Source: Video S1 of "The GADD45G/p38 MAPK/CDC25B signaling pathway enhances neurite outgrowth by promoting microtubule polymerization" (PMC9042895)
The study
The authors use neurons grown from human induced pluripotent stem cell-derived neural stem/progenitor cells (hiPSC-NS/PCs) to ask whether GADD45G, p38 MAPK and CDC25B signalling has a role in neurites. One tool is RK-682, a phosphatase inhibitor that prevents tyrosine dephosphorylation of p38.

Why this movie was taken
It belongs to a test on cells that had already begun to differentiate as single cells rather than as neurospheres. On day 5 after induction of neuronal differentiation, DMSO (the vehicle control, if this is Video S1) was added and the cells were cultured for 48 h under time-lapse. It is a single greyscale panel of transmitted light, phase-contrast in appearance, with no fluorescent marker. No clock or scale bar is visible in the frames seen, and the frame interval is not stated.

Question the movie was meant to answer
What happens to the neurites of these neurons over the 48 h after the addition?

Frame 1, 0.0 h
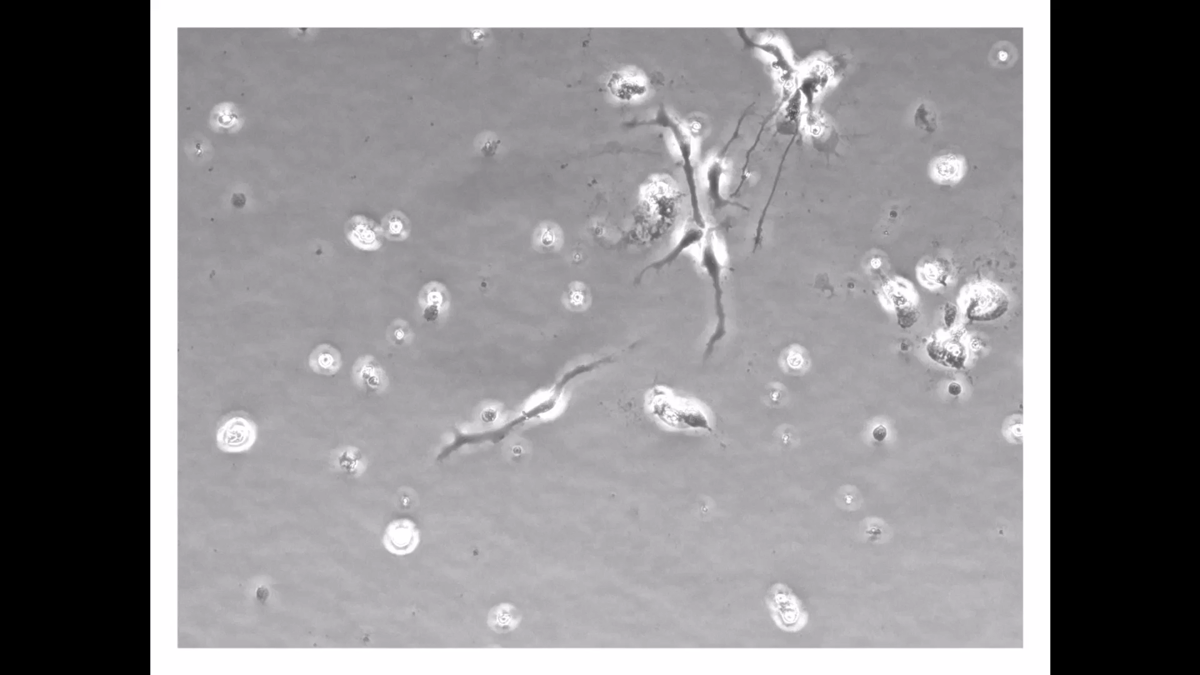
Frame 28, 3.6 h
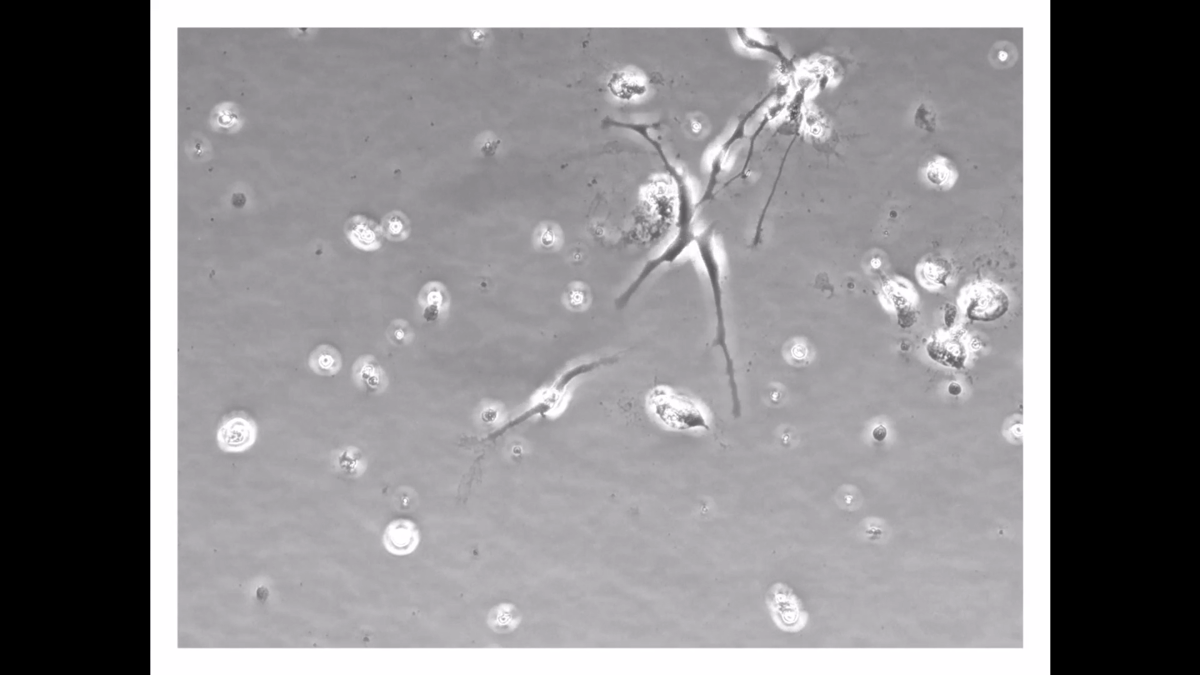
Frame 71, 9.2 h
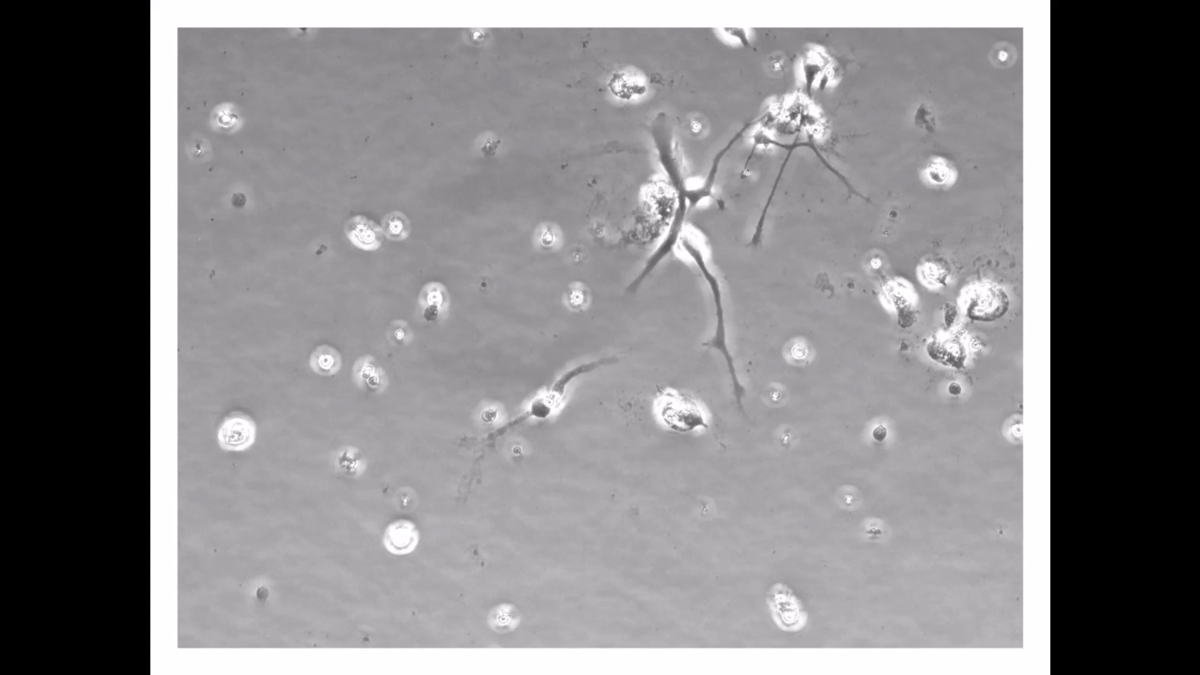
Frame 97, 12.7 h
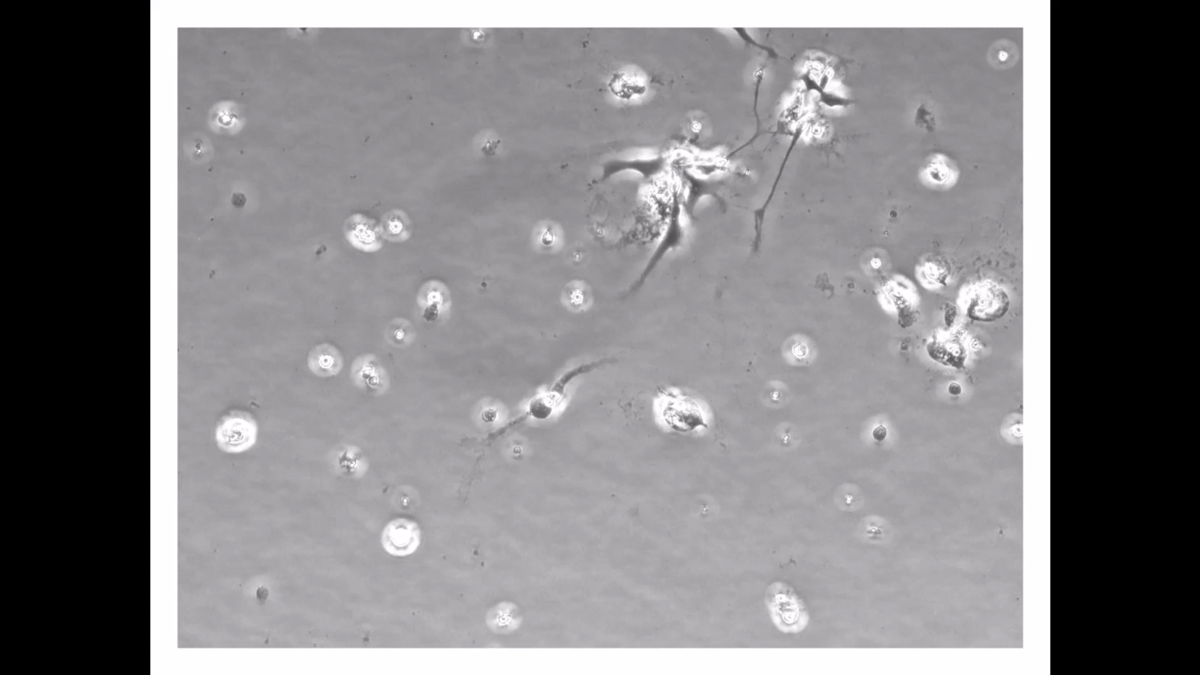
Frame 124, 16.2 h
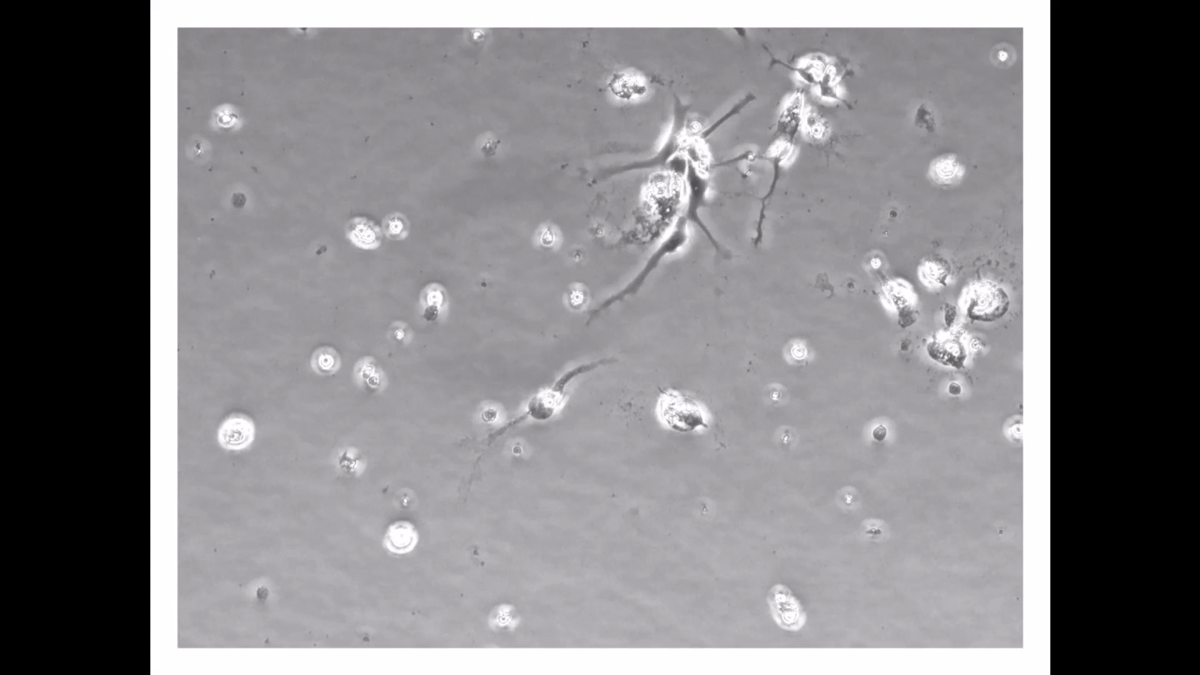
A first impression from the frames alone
A neurite tip stays parked near one site for 48 h, and the soma travels to it and stops. Seen: this neurite changes little for about 16 h while other processes come and go. A soma then leaves the cluster along it (about 16-19 h) and stops just short of the old tip. The tip makes a small advance around 19-23 h, then shortens, and at 48 h lies only slightly beyond its starting place relative to nearby debris. The soma still changes shape. Inference: the tip sits on an unusually strong adhesion, so the neurite serves as a fixed rail. Translocation uses up existing length and ends when the leading process runs out, because no new track is built beyond it. This would be a concrete cause of the stall, which the notes leave unexplained.

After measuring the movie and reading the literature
Cell body slides to its fixed tip, stops
In one young human neuron, the end of a long process stayed at nearly the same spot through the whole film; its cell body slid along the process, halted a short way from the end and stayed there, while another neuron that used up its process simply grew a new one and went on.

A migrating neuron normally extends a leading process and then draws its cell body forward. The reader proposed that in one control neuron the tip was glued in place, the soma used the process as a rail, and it stopped because the rail ran out.

First, what is missing. The cause cannot be tested here: there is no adhesion marker, no release of the tip and one such neuron. The extra test that could be run went against a general rule. A second neuron in the field held its tip beside a round cell, withdrew its process, came to lie near the old tip site and soon grew a new process in another direction. So 1 of 2 soma-to-tip approaches ended in a stall.

The observation itself holds for the one neuron. The movie has 122 real images and one corrected stage jump. The tip has median y 248.5 px before the soma leaves, 249 during, 248 after and 252 late, range 242-261. The soma travels about 100 px in 11 images, halts 29 px short and stays within y 213-228 to the end. The gap then widens to 40 px. When a neighbouring process touched the shaft, it bent by up to 14 px with the tip at its usual place in the most bent frame; but the thick distal shaft had drawn back about 20 px at frames 91-94 before refilling, so this is weak evidence of firm anchorage.

The interpretation is supported only in part. A held tip and a used-up process are seen. Unusually strong adhesion is untested, and other ends in the field are also still, though the best example may be an unhealthy cell. 'No new track' is too strong, since thin filaments reached beyond the tip. General loss of motility is a serious rival: the freed trailing end also parked. Handling at the jump is less likely because neighbours kept moving.

The paper shows this field in Fig. 5A but analyses neurite length only; its supplement has no time-lapse. The closest known case is terminal translocation toward a tip held at the pia (PMC3904877); soma movement during leading-process pause is also known (PMC10924819).

Caution on time: by eye, the control '48 hr' panel matches frame 145, whereas the drug '48 hr' panel resembles the end of its movie. Hours on the frames may be wrong by about 2.5-fold; the panels may not show equal times.

Verdict: a real single event, ordinary in kind.

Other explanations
1. Loss of motility (settling, differentiation or ill health); about 45% likely to contribute, compatible with the above. For: a second neuron restarted from a similar position; the freed trailing end also parks (median y 148); the soma stays rounded and bright. Against: tip filaments remain active.
2. Unusually strong adhesion at this site; about 15%. For: the tip holds its place during bending and regrows to it. Against: still tips are not unique. One end of a lower-left bipolar cell stays at (595-597, 363-364) in frames 148-365, though in frames 1-145 my detector flipped between x 595 and 616 and that cell may be unhealthy; another tip in the central group stays within about 20 px for frames 1-91 by eye.
3. Handling disturbance: arrest coincides with the jump at frame 148; about 10%. Against: the soma still moved about 10 px to frame 151, and neighbours keep moving.
4. Rear tether; about 10%. Against: the trailing process lets go of the cluster at about frames 148-154 and the soma goes no further.
5. Drift or encoding artefact: excluded.

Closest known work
Nearest: PMC3904877 (opened), terminal translocation of mouse cortical neurons: tip in contact with the pia, soma moves toward it as the process shortens. Same: soma travels to a held tip on existing process. Differs: slice, pial attachment, about 4 h. Left as new: only a single culture example without a pial landmark, with a long wait first.
PMC10924819 (opened): in cultured migrating neurons the soma translocates while the leading process pauses; growth-cone collapse is followed by somal deceleration. Differs: mouse V-SVZ cells, shorter times.
PMC11790904 (opened): process extension raises membrane tension and drives soma movement; a possible mechanism for a halt with a short process.
PMC7490296 (opened): review citing Jiang 2015; mid-process pulling detaches the growth cone first in stationary cells, the soma first in moving cells.
PMC5561127 (abstract only): somata move away from attached axon tips; reverse geometry.

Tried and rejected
Drift as cause of tip stability: rejected. Straight-line kymograph: good for the soma, poor for the neurite. Thick-tip measure after frame 151: contaminated by a neighbour's neurite (286-299). Automatic ridge following of the thin filament: unreliable, so reach is by eye. Trailing-end tracker breaks late and bipolar-end detector flips early. 'Running out of process always stalls the soma': rejected by the second cell. My first statement that the tip stayed within about 4 px during the bend: corrected. mmc4 as a repeat: no suitable event. Search for perikaryal translocation in culture: no closer match.

